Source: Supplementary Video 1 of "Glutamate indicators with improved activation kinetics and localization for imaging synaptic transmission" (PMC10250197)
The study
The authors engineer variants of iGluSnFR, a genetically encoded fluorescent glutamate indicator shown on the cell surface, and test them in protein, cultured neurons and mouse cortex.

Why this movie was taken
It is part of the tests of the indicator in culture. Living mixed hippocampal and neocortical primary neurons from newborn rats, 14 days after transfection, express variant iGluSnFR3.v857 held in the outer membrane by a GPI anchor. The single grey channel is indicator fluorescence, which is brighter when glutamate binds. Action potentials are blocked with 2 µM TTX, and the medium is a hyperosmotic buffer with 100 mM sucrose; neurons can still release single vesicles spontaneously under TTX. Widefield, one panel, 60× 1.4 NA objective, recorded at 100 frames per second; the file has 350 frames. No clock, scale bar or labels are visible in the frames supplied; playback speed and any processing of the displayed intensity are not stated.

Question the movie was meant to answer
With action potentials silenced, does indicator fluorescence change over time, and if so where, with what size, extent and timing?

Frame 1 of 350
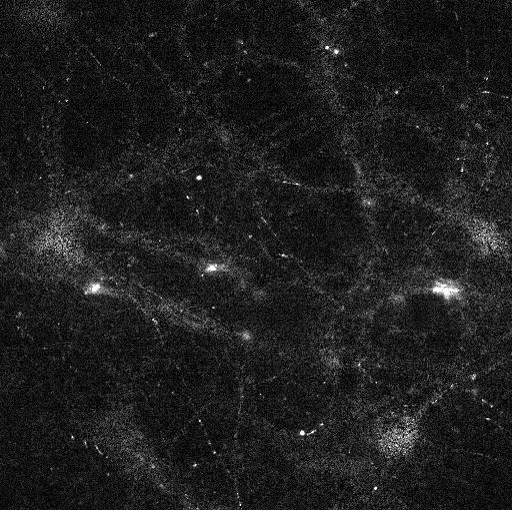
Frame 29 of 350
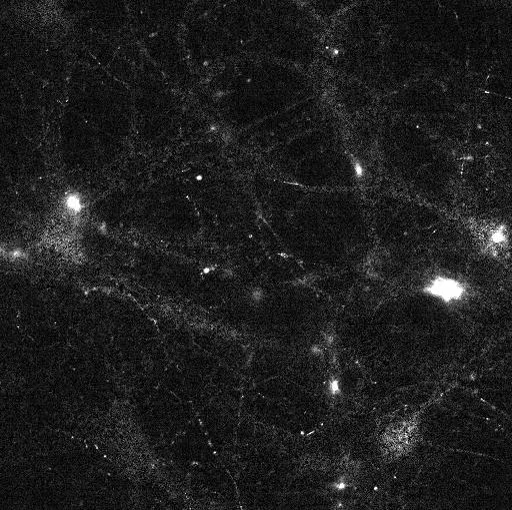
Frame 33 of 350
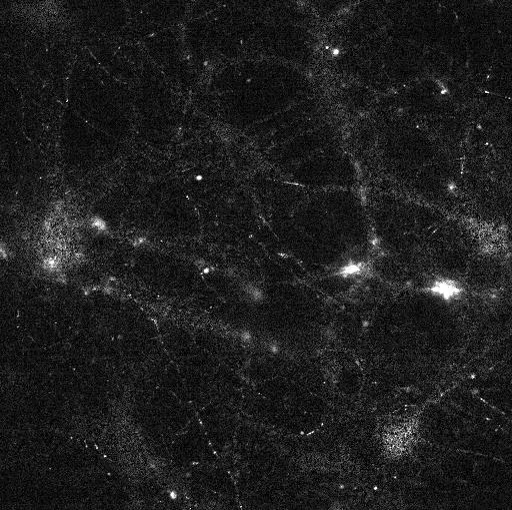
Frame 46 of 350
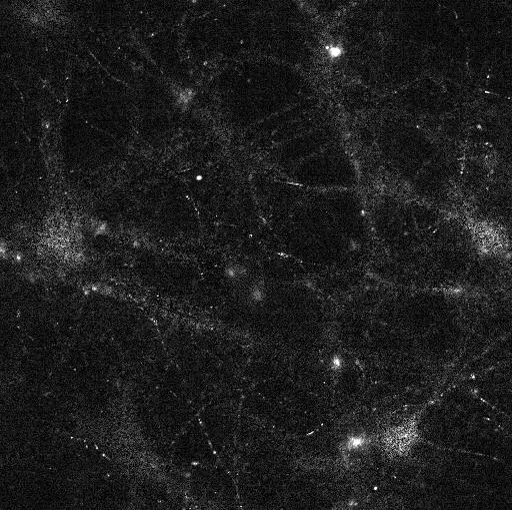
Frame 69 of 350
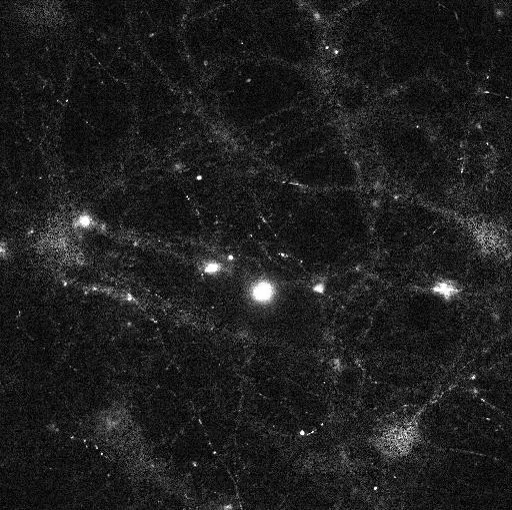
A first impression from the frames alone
One site keeps releasing glutamate for most of the recording, in bursts split by complete lulls. Seen: the site is lit in nearly 80% of frames (summary count), yet collapses within about 20 ms at roughly 0.5, 0.63, 1.72, 1.89, 2.36, 2.79 and 3.21 s and restarts within tens of milliseconds to about 100 ms. No other site inside the field behaves this way; most fire once. Known: spikes are blocked by TTX and spontaneous release at an ordinary bouton is rare. Inference: fast clearance in the lulls means the plateaus need repeated fusion. Sources could be a terminal with high resting calcium or bursting internal calcium stores, an injured or swollen bouton, or several synapses where neurites cross. The all-or-none lulls are hard to get from many independent synapses, so a shared on/off control in one terminal is worth testing.

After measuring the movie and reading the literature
One hotspot flickers nonstop despite silenced nerve spikes
In the one film of neurons with blocked electrical spikes, one spot stayed lit by glutamate most of the time with nine short dark gaps, in a pattern that steady random release of ordinary single packets would not give; what causes it was not tested, and the film's clipped and baseline-corrected display hides its true size, floor and timing.

With spikes blocked, a synapse normally releases a single vesicle now and then. One site, in the one movie of this kind, does much more. In pixels that rarely clip it is lit for 79-96% of 350 frames, depending on threshold, with nine lulls of 1-4 frames. The rest of the field does not dip with it.

The tests that would name a cause cannot be run: no presynaptic calcium or marker, no control indicator, no unclipped raw data, no second recording. What follows is about pattern, not mechanism.

Several parts of the first reading fail. The core is clipped near 250 grey, so all-or-none is not shown; the rim is graded. In lulls the core is darker than its surroundings, which suggests baseline subtraction, so 'complete' is not shown. Two other spots fade below background and snap back, an effect I attribute to processing. The seconds are doubtful: isolated events last 1.7-2.1 frames against seven expected from the paper's 70 ms at 100 fps. Nor is the site clearly unique: half of 1146 other sites gave two or more events, and other places match it in on-time or persistence, some of them static or processed.

What survives is the need for continued release. Isolated events lose about half their height in one frame, and the hotspot can fall that fast, yet its plateaus last much longer. A constant-rate random train of ordinary minis gives a compatible number of lulls if quanta are fixed, but not the persistence at lags 1-3, in 0 of 1000 simulations after filtering out slow trends. At lags 4-5 the strongest filter leaves no excess, and the simulations omit glutamate spread and the unknown display filter. I therefore infer a rate that varies over a few frames.

One switch in one terminal is not shown. Most sectors around the core change together, but spread from a bright core would do that; the left arm is less tied, and frames 19 and 46 show light to the left and right of the core. Several bursting neighbours remain possible.

The paper plots event clusters at single sites in Fig. 3b and Extended Data Fig. 6 without discussing them in the passages I read, and sucrose raises mini rate. Single hippocampal boutons were already reported to have short epochs of multiple releases beyond chance. Store-driven calcium transients reportedly do not contribute significantly to spontaneous release. I judge this one extreme example of a known kind.

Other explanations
1) Several independently bursting synapses at crossing neurites, about 40% that more than one site contributes materially (overlaps with the best explanation). For: frame 19 peaks left (col 436) and frame 46 right (col 457) of the core; the left arm's frame-to-frame changes correlate only 0.45-0.73 with the others. Against: the upper, lower and inner sectors correlate 0.84-0.92, but light and glutamate spread from one bright core would do that too.
2) Steady Poisson release of ordinary minis, about 5-10%. For: the lull count fits fixed quanta (9 seen, median 7-8, limits 3-14). Against: it exceeds variable quanta (median 3, limit 8), and the autocorrelation excess. 
3) Display processing as sole cause, about 10%. For: dark cores, and fade-and-snap spots, one at frame 48-49 beside the frame-50 lull. Against: hotspot lulls are 1-4 frames, recover through intermediate levels and change shape. It very likely sets the apparent floor and may shape slow trends. 
4) Injured or swollen bouton or high resting calcium as upstream cause: compatible, untested, about 25%. 
5) Glutamate-independent blinking or debris, about 5%: no control indicator; halo and fast decay favour glutamate. 
6) Whole-field focus or light artefact: not supported, bulk trace steady.

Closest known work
NEAREST, opened: PMC3424671. It states that single-bouton recordings at hippocampal synapses have multi-exponential mini intervals, not due to chance and related to 'short epochs of multiple quanta releases' (citing Abenavoli 2002, not opened). Same: clustered spontaneous release at one synapse. Differs: electrical recording, no near-continuous site. Left as new: only one extreme, near-continuous example seen optically, in one movie. 
PMC11063817 (opened): iGluSnFR3 boutons in culture, mean spontaneous rate 0.021 +/- 0.035 Hz in 2014 boutons, heterogeneous, not fitted by one exponential, linked to readily releasable pool; far lower rates. 
PMC10842353 (opened): store-derived presynaptic calcium transients occur but do not contribute significantly to spontaneous glutamate release; counts against the store-burst idea. 
PMC5680226 (abstract only): ryanodine-receptor calcium bursts with raised release in a C. elegans mutant. 
PMC10250197 (source, opened).

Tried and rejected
Repeated frames and global dips: none found. Numeric wrap-around of the display: rejected for the fade-and-snap spots because halo pixels go from about 3 to 130, not to 255. First centring sat at a crop edge, redone. Counting sources by NMF on 78 low frames failed: residual 11% with one component and 6.7% with two, but extra components include neighbouring sites. Using duty, run length or lag-5 autocorrelation to show uniqueness failed: other places match or exceed the hotspot. Videos 2 and 4 contain bright variable spots but cannot serve as controls.

